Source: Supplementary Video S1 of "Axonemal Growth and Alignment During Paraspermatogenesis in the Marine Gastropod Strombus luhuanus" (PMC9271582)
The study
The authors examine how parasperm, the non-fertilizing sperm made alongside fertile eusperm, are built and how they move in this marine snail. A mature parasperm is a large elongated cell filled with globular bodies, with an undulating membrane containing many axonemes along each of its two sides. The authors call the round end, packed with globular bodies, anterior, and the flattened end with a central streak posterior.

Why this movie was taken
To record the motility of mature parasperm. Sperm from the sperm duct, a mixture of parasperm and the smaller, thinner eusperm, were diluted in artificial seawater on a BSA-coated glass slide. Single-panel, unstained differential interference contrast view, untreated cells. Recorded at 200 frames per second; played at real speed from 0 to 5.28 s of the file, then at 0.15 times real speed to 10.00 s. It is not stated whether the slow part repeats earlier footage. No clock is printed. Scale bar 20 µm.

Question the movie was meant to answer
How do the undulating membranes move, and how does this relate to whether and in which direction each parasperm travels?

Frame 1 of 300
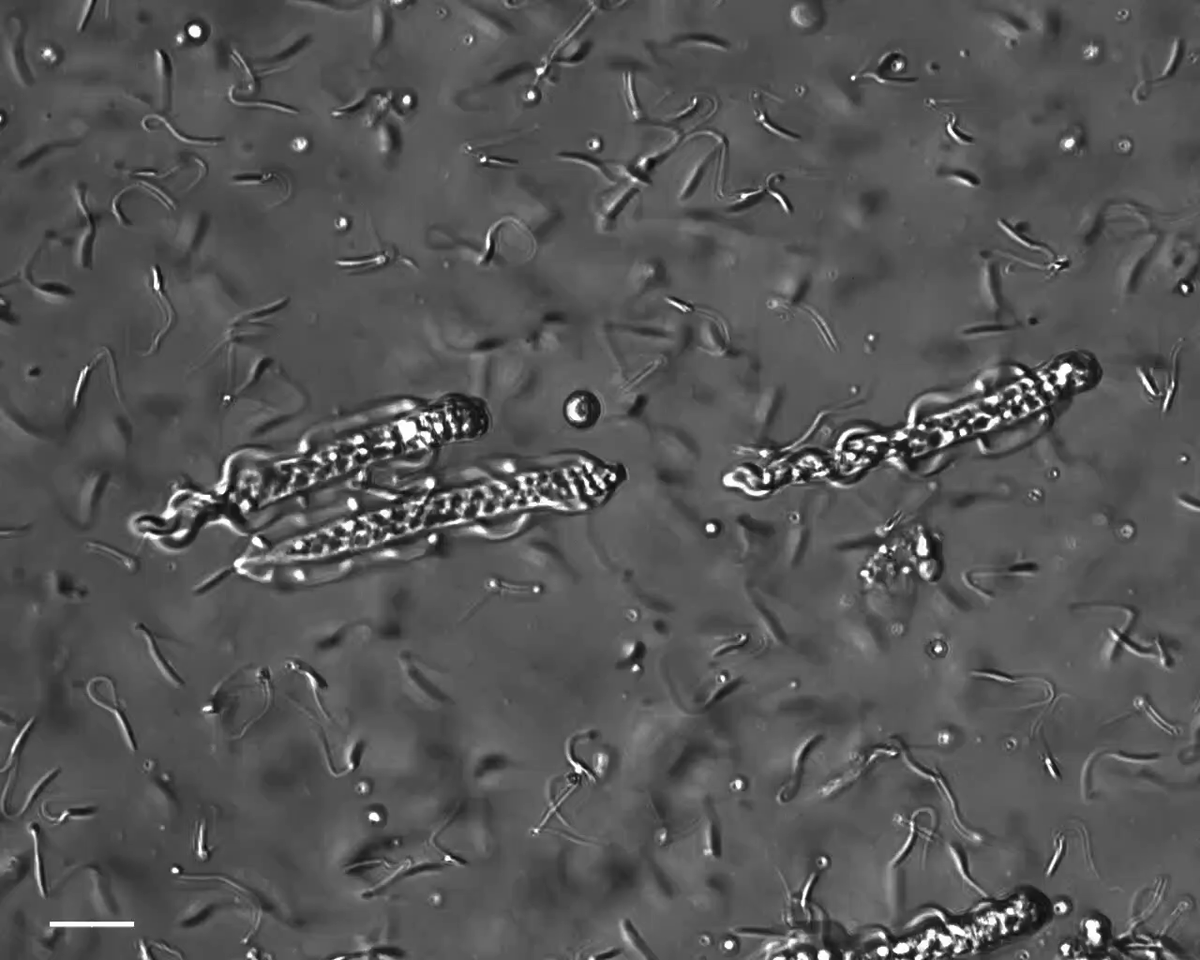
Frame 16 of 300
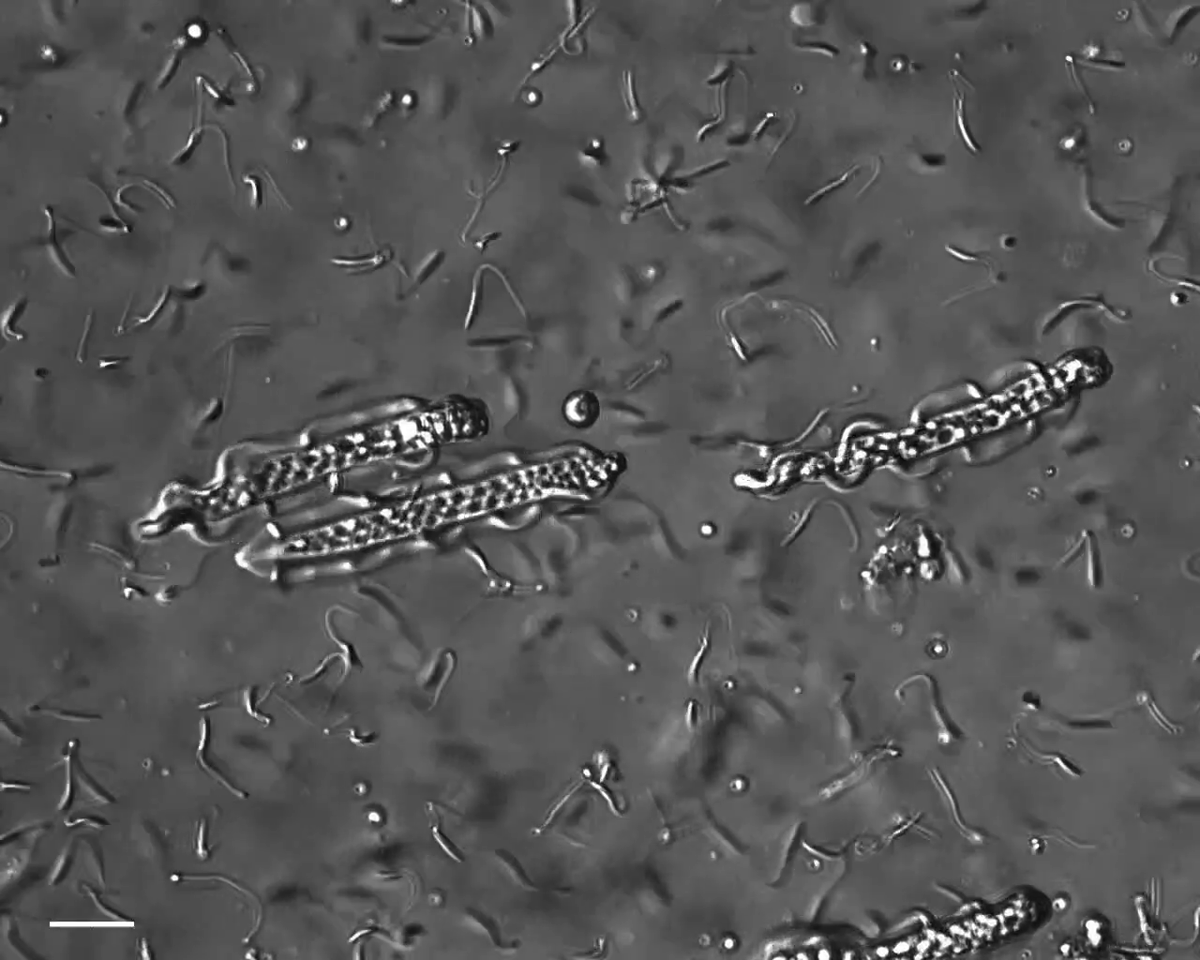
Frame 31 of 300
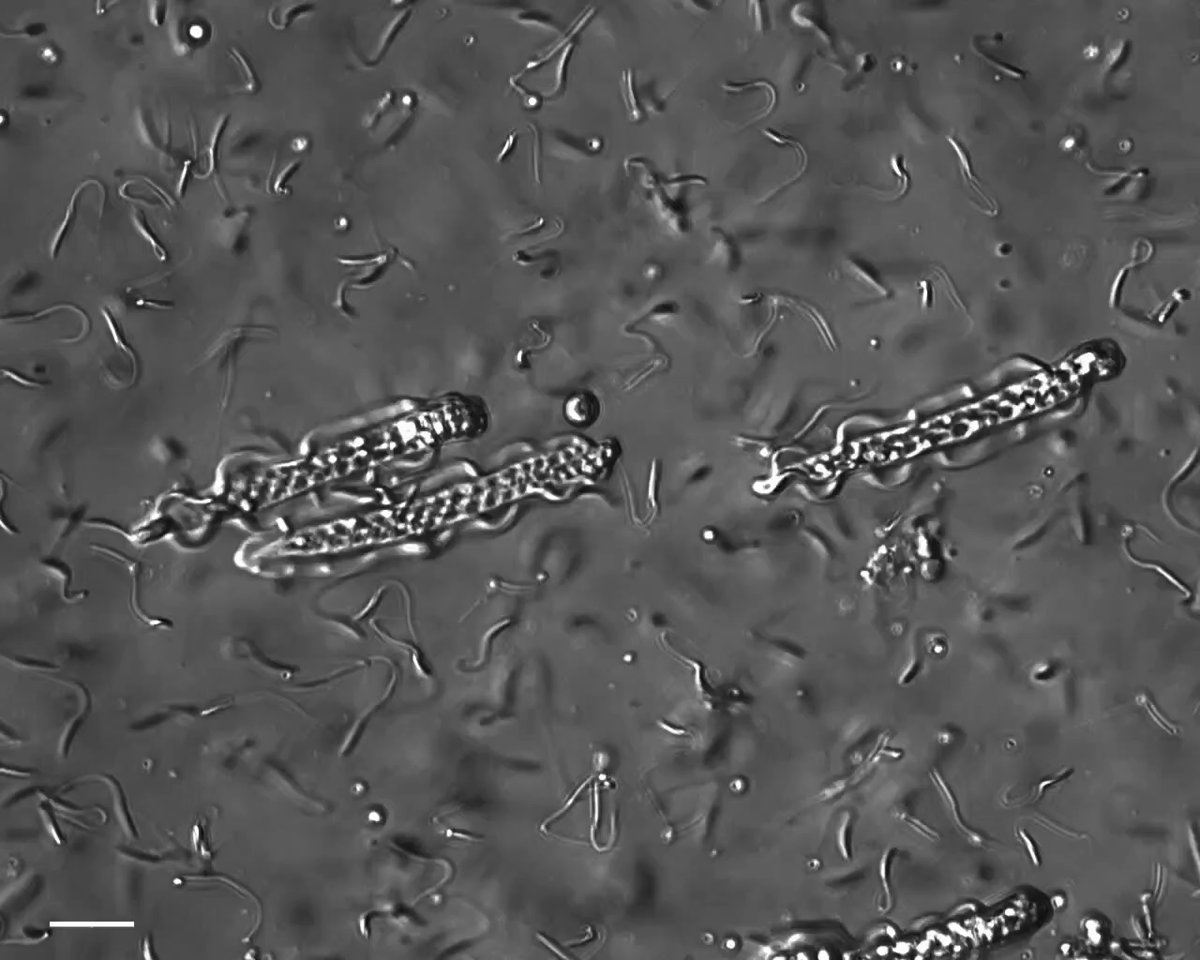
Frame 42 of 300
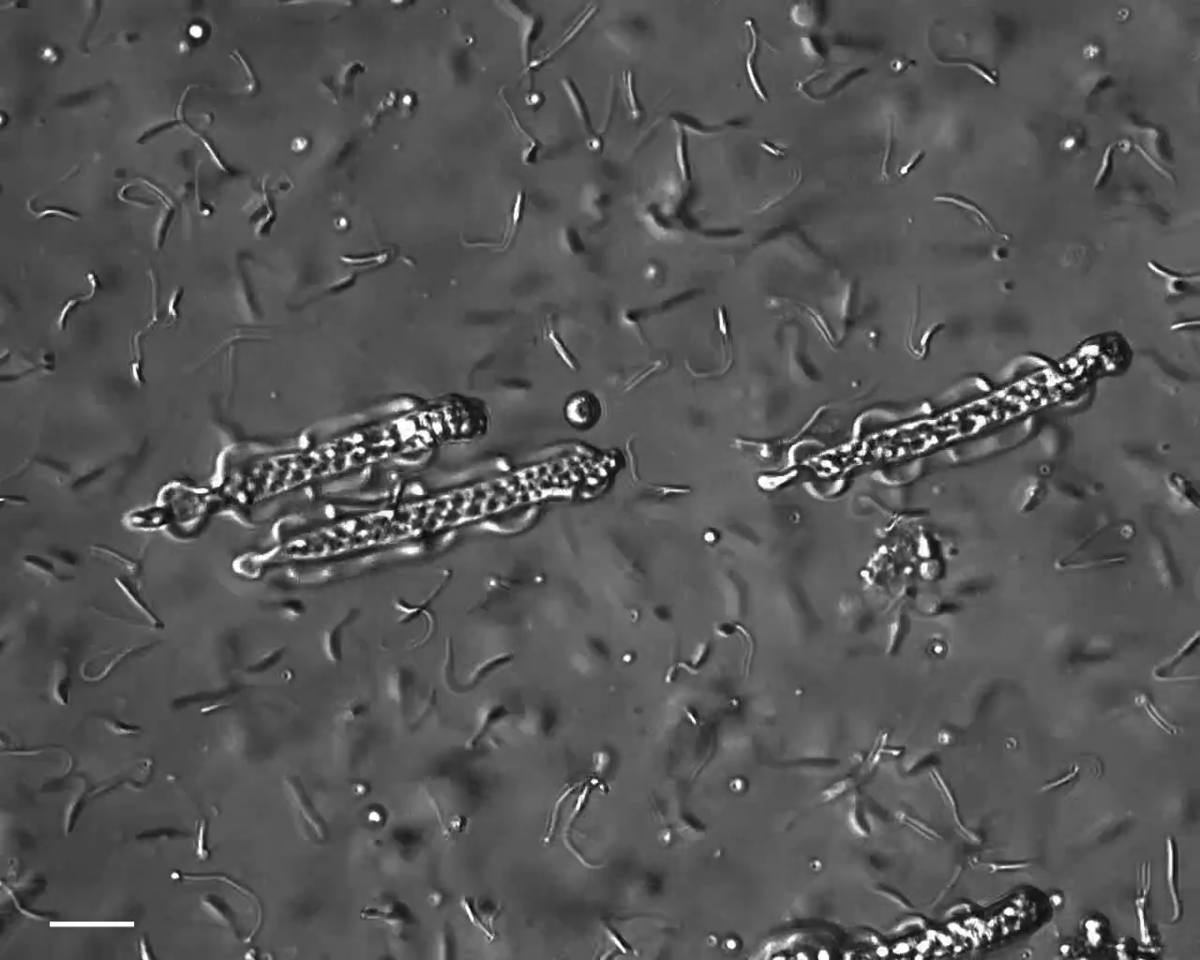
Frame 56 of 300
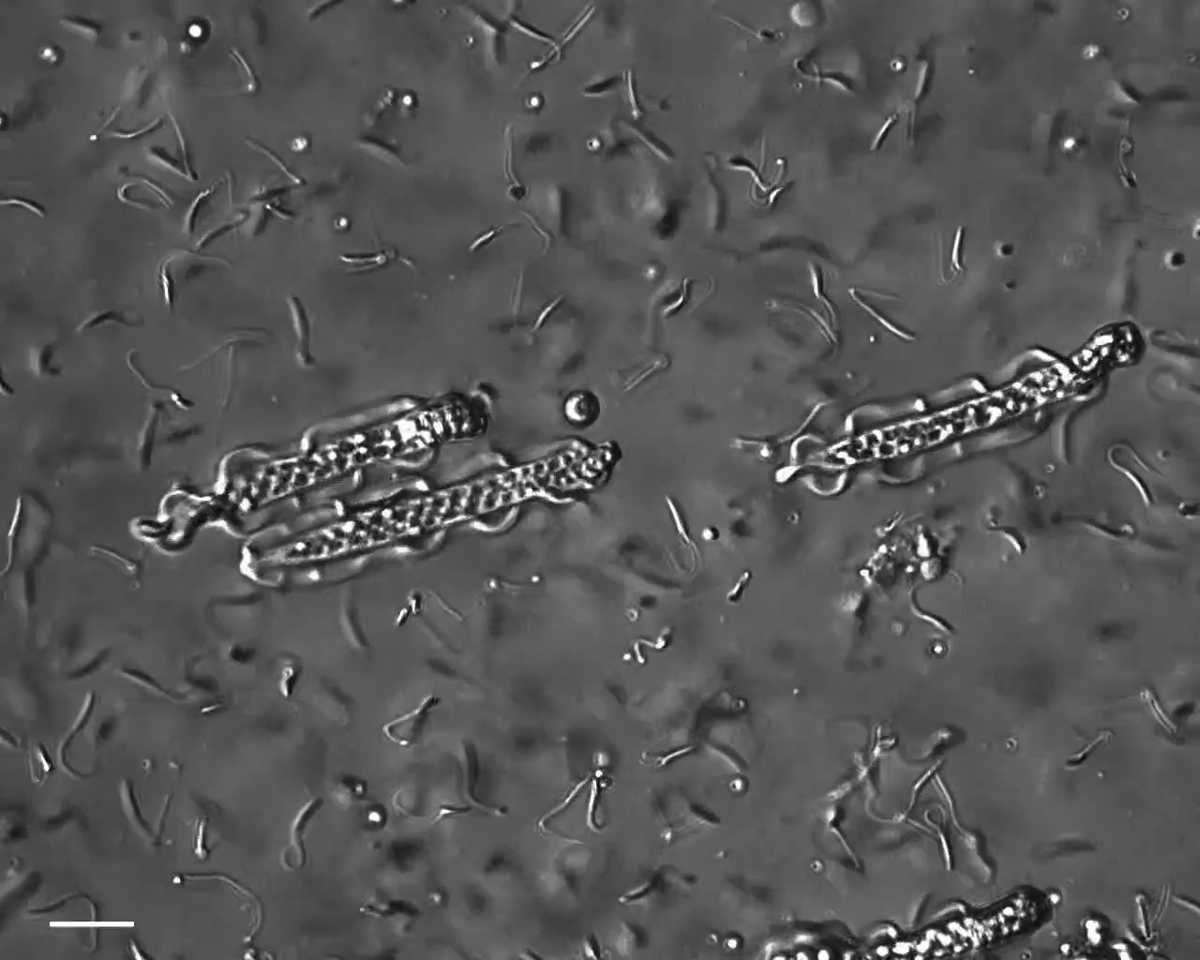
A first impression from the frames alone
The two membranes of one cell beat at different frequencies. From the earlier measurements, the stalled neighbour's inner and outer membranes beat at about 1.7 and 2.6 per second, and the twisted cell's outer and inner ones at about 2.3 and 2.8. Waves on all flanks run the same way. This implies a shared control of direction but a separate rhythm on each side, so there may be no single pacemaker for the cell. Local contact or load could also slow one flank, since both cells are probably held.

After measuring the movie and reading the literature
Two sides of one sperm keep separate rhythms
In three of five conch helper sperm measured, the beating membranes on the two sides of the same cell ran at different speeds and slid past each other in timing, while a fourth was nearly matched and a fifth was too unsteady to judge.

What cannot be tested here comes first: no movie loads one flank, removes contact, or separates the membranes, so the cause of what follows is inferred.

Parasperm of this conch carry two long undulating membranes, each with about 140 axonemes. Do both sides of a cell beat together? In 3 of 5 cells measured they do not.

The movie has one cut after frame 179, followed by a slow replay of frames 1-19. Straightened kymographs show anterior-to-posterior waves on both held cells, and the 200 fps replay excludes aliasing. The first reader's numbers hold: 1.73 and 2.59 Hz on the lower cell, 2.28 and 2.78 Hz on the upper. One flank gains 4.68 cycles on the other in the lower cell and 2.65 in the upper. As a control, two parts of one flank drift 0.04 cycle or less in 4 of 6 tests, but 0.50 on the lower inner flank and 0.24 on one Video3 flank. The lower inner flank is irregular, and its spectral fit fell below its null in two of three segments.

In Video2, one backward swimmer beats at 19.08 and 21.5 Hz, with 2.51 cycles of drift, so the refutation proposed in the finding, one frequency in every free cell, fails for that cell. Against this, the slow traveller is nearly matched at 2.51 and 2.59 Hz. Video3 is too unsteady to count.

Contact alone fits poorly. The slow flank faces the neighbour in the lower cell but faces away in the upper, and Video2's cell has no neighbouring parasperm in view. Still, the upper outer flank is partly arrested, glass contact was not excluded, and eusperm touch Video2's cell. One facing pair of membranes on neighbouring cells did not synchronise.

The best reading is two oscillators per cell that are not locked in these three cells. How weak the coupling is stays open: slip-rate modulation was 0.03, 0.21 and 0.30, from few slips. Shared control of direction is not secured, since Video3 carries waves both ways on one cell.

The source passages I read give direction and wave velocity, not frequency or left-right comparison. Figures 5 and 6 number crests on one flank; Tables S1 and S2 were unavailable. The nearest opened work is on Chlamydomonas, whose flagella differ alone but usually lock, with slips and drifts. New here is a sustained mismatch between two many-axoneme membranes in three parasperm. Next: both flanks of many free cells at 200 fps, with and without contact.

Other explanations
1. Contact, adhesion or load sets one flank's rate (about 30%, and a likely contributor in the held cells). For: the lower cell's slow flank faces its neighbour; the upper cell's slow outer flank is partly arrested. Against: in the upper cell the flank facing the neighbour is the faster one; Video2's cell has no neighbouring parasperm in view and still differs by 13%. Not excluded: glass contact in any cell, and eusperm touching Video2's cell. The test (same cell before and after contact) cannot be run on these movies.

2. Measurement artefact: aliasing, crosstalk, drift, cell roll (under 5%). Against: 200 fps replay agrees; Video2 was measured at 200 fps; most same-flank controls are near zero. Roll was judged by eye only, not measured. The faint 2.8 Hz on the upper outer front is probably crosstalk and was not used.

3. 2:3 locking in the lower cell (about 5%). Mean ratio is 0.669, and the generalised phase returns to zero at the end after wandering up to about 0.5 cycle. Not supported, but one cell cannot settle it.

4. Neighbouring cells drive each other's facing membranes (under 5%): 2.78 vs 1.73 Hz, 5.65 cycles of drift, modulation 0.01 (one pair).

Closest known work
Nearest opened: PMC3973360 (passages). In Chlamydomonas the two flagella differ when alone (57 and 81 Hz) and lock at 63 Hz together, with slips and some drifts. Same: two oscillators of different rate on one cell, and drift is already known there. Left as new: sustained mismatch between two many-axoneme membranes in 3 of 5 parasperm, with both present.
PMC11098555 (opened, passages): strong one-sided basal coupling in Chlamydomonas; differs in that three parasperm here do not lock.
PMC9271582 (source, opened): same cells; direction and velocity, no side-by-side frequency in passages read.
PMC13657279 (opened, keyword passages): same species; Ca2+ changes propagation direction, scored per cell; no frequency or left-right comparison found there.
PMC4113993 (not opened, abstract only): separate Volvox cells synchronise through fluid at close spacing; one facing pair of parasperm here does not.
Searches 27, 28, 29, 33, 35, 36 and 39 returned no report of left-right frequency in parasperm; they cover open-access titles and abstracts only.

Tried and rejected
Aliasing (200 fps replay agrees). Splicing (one cut, a replay). Neighbour synchrony (none in one pair). 2:3 locking (phase wanders). Single-station crest counts (unreliable). First comb fit on Video2 picked sub-multiples (6.35 and 7.2 Hz); direct spectra gave 19.1 and 21.5 Hz. Video3 not counted: windowed rates wander (up 16.9-18.6, down 17.1-17.9 Hz), one same-flank control drifts 0.24 cycle, and an earlier phase estimate was not monotonic. The cell at the lower edge of the main movie was not measured. An earlier wording, 'each membrane keeps one frequency along its length' and 'essentially uncoupled', is withdrawn: the lower inner flank and the modulation values do not support it.

